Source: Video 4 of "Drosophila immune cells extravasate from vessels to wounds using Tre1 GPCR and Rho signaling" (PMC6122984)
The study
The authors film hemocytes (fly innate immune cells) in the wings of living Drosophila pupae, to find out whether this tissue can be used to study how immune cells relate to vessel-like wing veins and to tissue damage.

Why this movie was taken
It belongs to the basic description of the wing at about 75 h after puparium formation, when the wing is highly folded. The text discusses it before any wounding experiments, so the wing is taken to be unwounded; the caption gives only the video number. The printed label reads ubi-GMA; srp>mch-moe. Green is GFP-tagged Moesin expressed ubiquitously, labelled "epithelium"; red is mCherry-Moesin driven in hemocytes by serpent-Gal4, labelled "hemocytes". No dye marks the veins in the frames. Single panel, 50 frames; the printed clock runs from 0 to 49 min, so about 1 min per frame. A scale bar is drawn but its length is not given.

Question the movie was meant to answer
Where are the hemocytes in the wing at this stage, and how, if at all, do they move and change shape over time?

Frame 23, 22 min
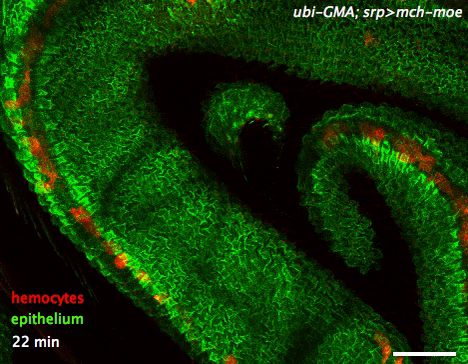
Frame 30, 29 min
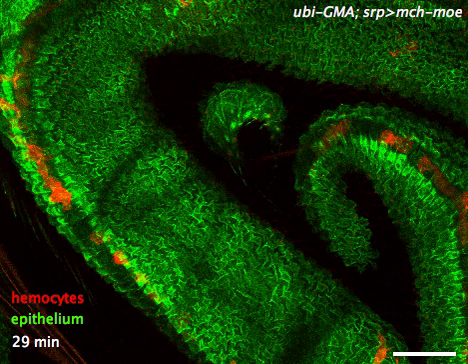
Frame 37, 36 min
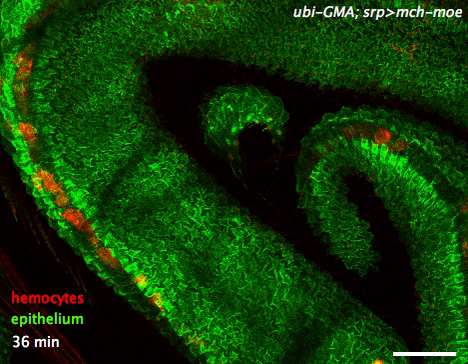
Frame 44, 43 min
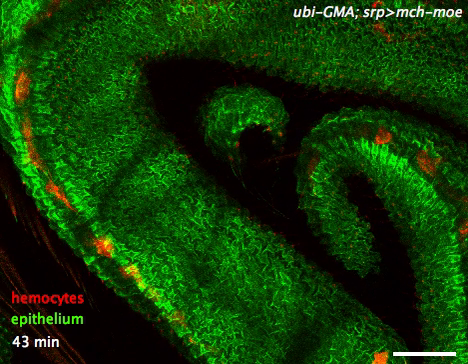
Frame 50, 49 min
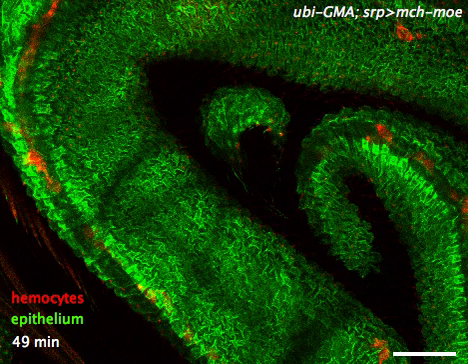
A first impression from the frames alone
Branched hemocytes appear outside the presumed veins in a wing taken to be unwounded. A faint branched hemocyte is visible from about 18-19 min in tissue that looked empty before, and a second appears from about 22 min. They reshape and shift by about a body length but stay in the same small area to 49 min. Their branched form differs from the compact or spindle-shaped cells in the tracks. Hemocytes that leave veins without a wound would be unexpected if veins confine them. They may be crawling between the two epithelial sheets, lying in an unseen vein, attached to tissue at another depth, or drifting into focus. The epithelium refocuses at about 15 min, shortly before the first one appears, so a depth artefact is a serious rival.

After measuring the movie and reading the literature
Immune cells outside veins, already reported as rare
In one film of a fly wing presumed unwounded, at least two branched blood cells crawl where no vein can be seen, and the source paper already says that blood cells are now and then outside veins, or leave them, without a wound.

Most hemocytes in this pupal wing file along tracks that look like veins. The first reader noticed a few branched red cells elsewhere, in the broad upper epithelium. They are there. A cell body is present in 31 of 31 frames from 20 to 50, at least two cells in all, while an aligned patch shows no signal in frames 3-19.

What cannot be tested comes first. The movie has no vein dye, no depth information and no death marker, so whether these cells left a vein, at what depth they lie, and why, stay open. Nor is any cell seen to cross a vein wall.

Two parts of the description need correcting. A red process pokes below the printed label in frames 1-2, and red cells recur above it, so the region was not simply empty. The first cell seems to come from beneath that label: a faint process is seen at its edge in frames 17 and 19 before the body emerges. It pauses about three minutes, then moves roughly 24 um to meet a second cell, which faded in nearby.

The reader's main worry, focus, was tested. The lower epithelium snaps into focus at frame 16; the upper shows no step then or at frame 20. A slow change remains possible, because green brightness and static red puncta rise steadily, and the second cell could have changed depth.

Is there a hidden vein? A dark-channel filter finds both visible tracks. Under the cells it reads like plain epithelium in frames 20-50, but about twice plain in frames 3-19, and the area the cells occupy is about as elongated as the tracks. So the vein is less likely but not excluded. Their branched shape, like that of cells outside veins in the wounded movie and figures, favours hemocytes crawling between the two wing sheets; I give this about 55%. The other unwounded movies that I opened cannot decide.

The source paper has already met this. It states that hemocytes rarely remain outside veins, and that without wounding a single hemocyte left a vein in 6.7% of 30 videos, perhaps because of local cell death; those cells were excluded from its counts. It also shows the space between the sheets in unwounded tissue. It does not point out the cells in Video 4.

What is left is small: in one movie, at least two cells meet and part in one patch away from the two visible tracks. The observation is mostly right, the interpretation only partly supported, and the phenomenon already reported.

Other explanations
1. Hemocytes in an unseen vein or cross-vein, about 27%. For: convoluted veins, red cells recurring along the top edge, elongated occupied area, raised dark-channel score in frames 3-19. Against: branched form; score at plain level in frames 20-50; well below the tracks.
2. Cells at another depth or on another layer coming into focus, about 15%. For: cell 2 appears faintly in open tissue; slow rise in green mean and puncta. Against: the lower-epithelium refocus at frame 16 has no counterpart in the upper expanse, and cell 1 is clear only at frame 20. Motion relative to tissue argues against a fixed cell, not against a moving one changing depth.
3. Drift alone uncovering a static cell, about 2%. Against: 10-30 px motion remains after registration.
4. Noise, bleed-through or autofluorescence, about 1%. Against: size, motion and shape differ from the static puncta lattice.

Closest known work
PMC6122984 (opened; source) is the nearest: same kind of stock and stage, reports rare hemocytes outside veins and single spontaneous exits in 6.7% of 30 videos. What is left: at least two cells meeting in one patch, in another part of the wing.
PMC11856899 (passages opened): butterfly pupal wing, hemocytes travel along lacunae and then to a damage site, where they form clusters; differs in species, wounding, stage.
PMC10560556 (passages opened): pupal hemocyte diversity; the passages found do not treat the pupal wing.
PMC4912690 (found in a check, not opened): corpse engulfment primes macrophages; a lead only for an apoptosis trigger.

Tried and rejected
Frame-16 refocus as the cause: absent in the upper expanse. Drift alone: motion remains after registration. Hidden-vein filter with both tracks as positive controls: negative in frames 20-50, weakly raised in frames 3-19, so undecided. Wandering over an area as evidence against a vein: withdrawn, elongation 2.59 versus 2.84 and 3.03; patch-length arcs of the left track range 1.36-3.66, so the measure does not discriminate. Repeat in other unwounded movies: not decisive. V1, V7, V8 not opened (limit of five).

